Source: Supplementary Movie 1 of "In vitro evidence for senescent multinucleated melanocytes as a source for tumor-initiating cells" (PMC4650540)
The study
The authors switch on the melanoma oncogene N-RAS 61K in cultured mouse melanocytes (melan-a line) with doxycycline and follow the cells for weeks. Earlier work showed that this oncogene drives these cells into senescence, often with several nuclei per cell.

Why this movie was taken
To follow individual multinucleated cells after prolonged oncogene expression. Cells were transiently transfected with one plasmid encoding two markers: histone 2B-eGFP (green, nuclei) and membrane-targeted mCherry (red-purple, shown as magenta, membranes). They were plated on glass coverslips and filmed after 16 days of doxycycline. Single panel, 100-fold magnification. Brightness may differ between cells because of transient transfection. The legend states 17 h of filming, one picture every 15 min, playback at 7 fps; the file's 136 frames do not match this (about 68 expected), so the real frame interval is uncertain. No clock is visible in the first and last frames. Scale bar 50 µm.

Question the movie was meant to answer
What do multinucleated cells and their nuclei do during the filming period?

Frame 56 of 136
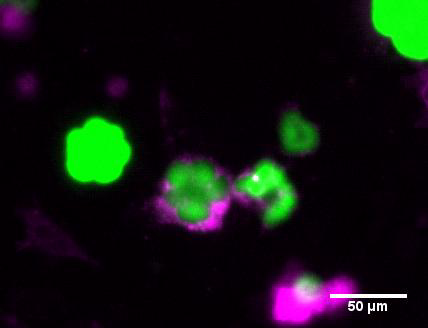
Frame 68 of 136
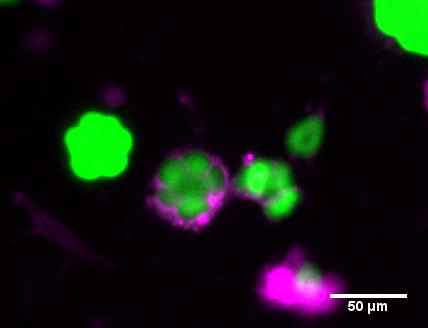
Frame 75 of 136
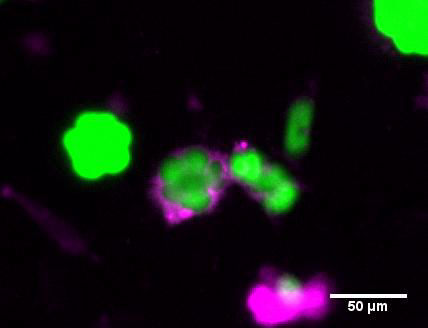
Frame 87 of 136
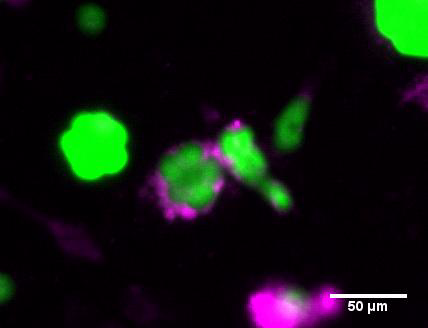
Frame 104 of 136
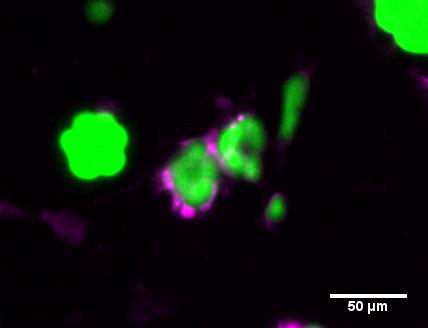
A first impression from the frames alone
The shed nucleus seems to be left behind as chromatin drains out of a larger rear mass. Seen: at 75 the rear of the cluster is a broad mass. By 82-87 it has become a much smaller bead while chromatin signal runs continuously through a tapering neck into the main group, and the link is lost only around 93-97. Inference: the body may be a severed lobe of a larger or interconnected nucleus, not a whole nucleus moved intact. Known from other work: nuclei squeezed or stretched through narrow necks can rupture and gain DNA damage. The small cell could therefore inherit an incomplete genome. Alternative: a small intact nucleus sat behind a larger one that moved away, with blur joining them.

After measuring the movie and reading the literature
Nuclear material seems to split as cell buds
In the one shedding event filmed, the DNA-marker signal at the rear of a giant many-nucleus pigment cell shrinks to about a third and stays joined to the parent until a neck closes, but the film cannot tell a nucleus being split from one nucleus sliding off another.

One test decides this question and cannot be run here: a depth-resolved view of the nuclear envelope. The nearest test available, asking whether the final body plus a separate overlying body explains the images, came out compatible with that rival. So the interpretation stays open, and it rests on one event.

A large melanocyte driven into senescence by oncogenic N-RAS carries a lobed cluster of nuclei and sheds a small cell. Does the small cell get a whole nucleus or a piece of a larger one?

The visual claim is right. The rear lobe, separable at frames 60-66, holds about 130,000 units of histone signal. The shed body holds a steady 40,000-42,000 from frame 94 to 108, about a third of that. Bleaching does not explain it: a neighbouring cell stays within a few percent and sharpness does not jump. The bead's own loss falls mostly between frames 86 and 90 and then stops, and it includes the side away from the neck. At 88-89 no gap separates bead and parent; the waist then returns and closes at 94-97. Superposed separate pieces do not reproduce that plateau, so blur between in-focus bodies is excluded. The green is mainly nuclear, judging from the adjacent cell. From 86 to 90 the signal lost from tail and neck is matched on the parent side to about 1%, so it moved rather than vanished, although clipping limits this check.

Several results go against a draining nucleus. A compact bead is distinct by 79 and a partial waist exists at 85-86. The waist's refilling is small, about 6,000 units against a 21,000 loss from the tail strip, and the neck region shows no lasting rise. The final body fits whole inside the earlier tail. With fixed boundaries the neighbour's total drops about 10%. A large nucleus sliding off a small one would look much the same. I put severing of a stretched lobe at about 45% and the sliding nucleus at about 43%. Rupture, DNA damage and an incomplete genome are untested.

The other budding event, in Movie 2, shows no such neck (0 of 1), though a round cell overlaps it. Figure 2b shows this event and its neck; the paper calls it asynchronous cytokinesis and does not measure it. Its karyotypes show modest chromosome gains and losses in four of four clones, which does not test this body. Nuclear budding with chromatin threads is known from ovarian giant cells (PMC5177773), and the depth ambiguity is stated in PMC9368617. This is at most a new case of a known kind.

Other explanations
1) A small intact nucleus lay over, under or beside a larger one that withdrew (about 43%). For: summed widefield light falls when overlapping nuclei separate; the lobe is a two-peaked crescent at 68; a bead and partial waist come early; the final body subtracts cleanly from the tail at 82-87; signal conservation fits this as well. Against: no gap at 88-89, and the remaining excess at 82-84 lies mostly on the far side of the bead (24.7k vs 9.4k at 82), so the larger body would have to cover the bead completely and slide off it. 2) Halo, focus or bleaching (about 5%): superposition, steady neighbour and sharpness argue against; a local height change of the bead is possible (its peak dims again at 112-120 with little change in total). 3) Late cytokinesis with a chromatin bridge after mitosis (about 4%): no condensed plate or paired masses in the sheets at 40-101; products very unequal. 4) Unbound GFP in cytoplasm or a dying fragment (about 3%): neck far above the left cell's cytoplasm, but the neighbour's own cytoplasm could not be sampled; the body persists to the end of the film.

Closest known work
Nearest: PMC5177773 (opened): live H2B imaging of paclitaxel-induced giant ovarian cancer cells; nuclear budding, fragmentation and fission without mitosis, daughters linked by thin chromatin threads in cytoplasmic branches, semi-attached daughter nuclei with partial membrane, new karyotypes. Same: small nuclei leave a giant cell with chromatin linking them. What is left as new: oncogene-driven senescent melanocytes, a broad tongue rather than a thin thread, and a measured fall of the bud's signal before closure, in one event. PMC9368617 (opened): senescent polyploid MCF-7 budding, lamin A/C intact in subnuclei; warns that fluorescence time-lapse cannot tell whether a small cell is above, below or inside. PMC11394378 (opened): review of nuclear budding and neosis in senescent and polyploid cells. PMC4562906 (opened): RAS-induced multinucleation by mitotic slippage. PMC13672370 (opened): slippage gives soft, deformable polyploid nuclei; no severing in the passages read. PMC1664585, PMC8334289, PMC3858113: search entries only.

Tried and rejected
Gaussian-plus-plane fits of the bead (unstable while clipped or merged). Watershed of the whole cluster (pieces change identity; used only for the lobe at 60-66). First rear-tip measure before frame 77 latched onto other objects; discarded. Wide-strip bead flux before 89 includes parent signal; apertures preferred. Reading the waist's refilling as visible flow of chromatin from the bead: weakened, as the waist gained about 6k while the tail strip lost 21k. Additive-overlap test meant to exclude the two-nucleus rival: it did not. Green filling the whole cell: low green in the left cell's magenta cytoplasm argues against it. Duplicate or interpolated frames: none found.

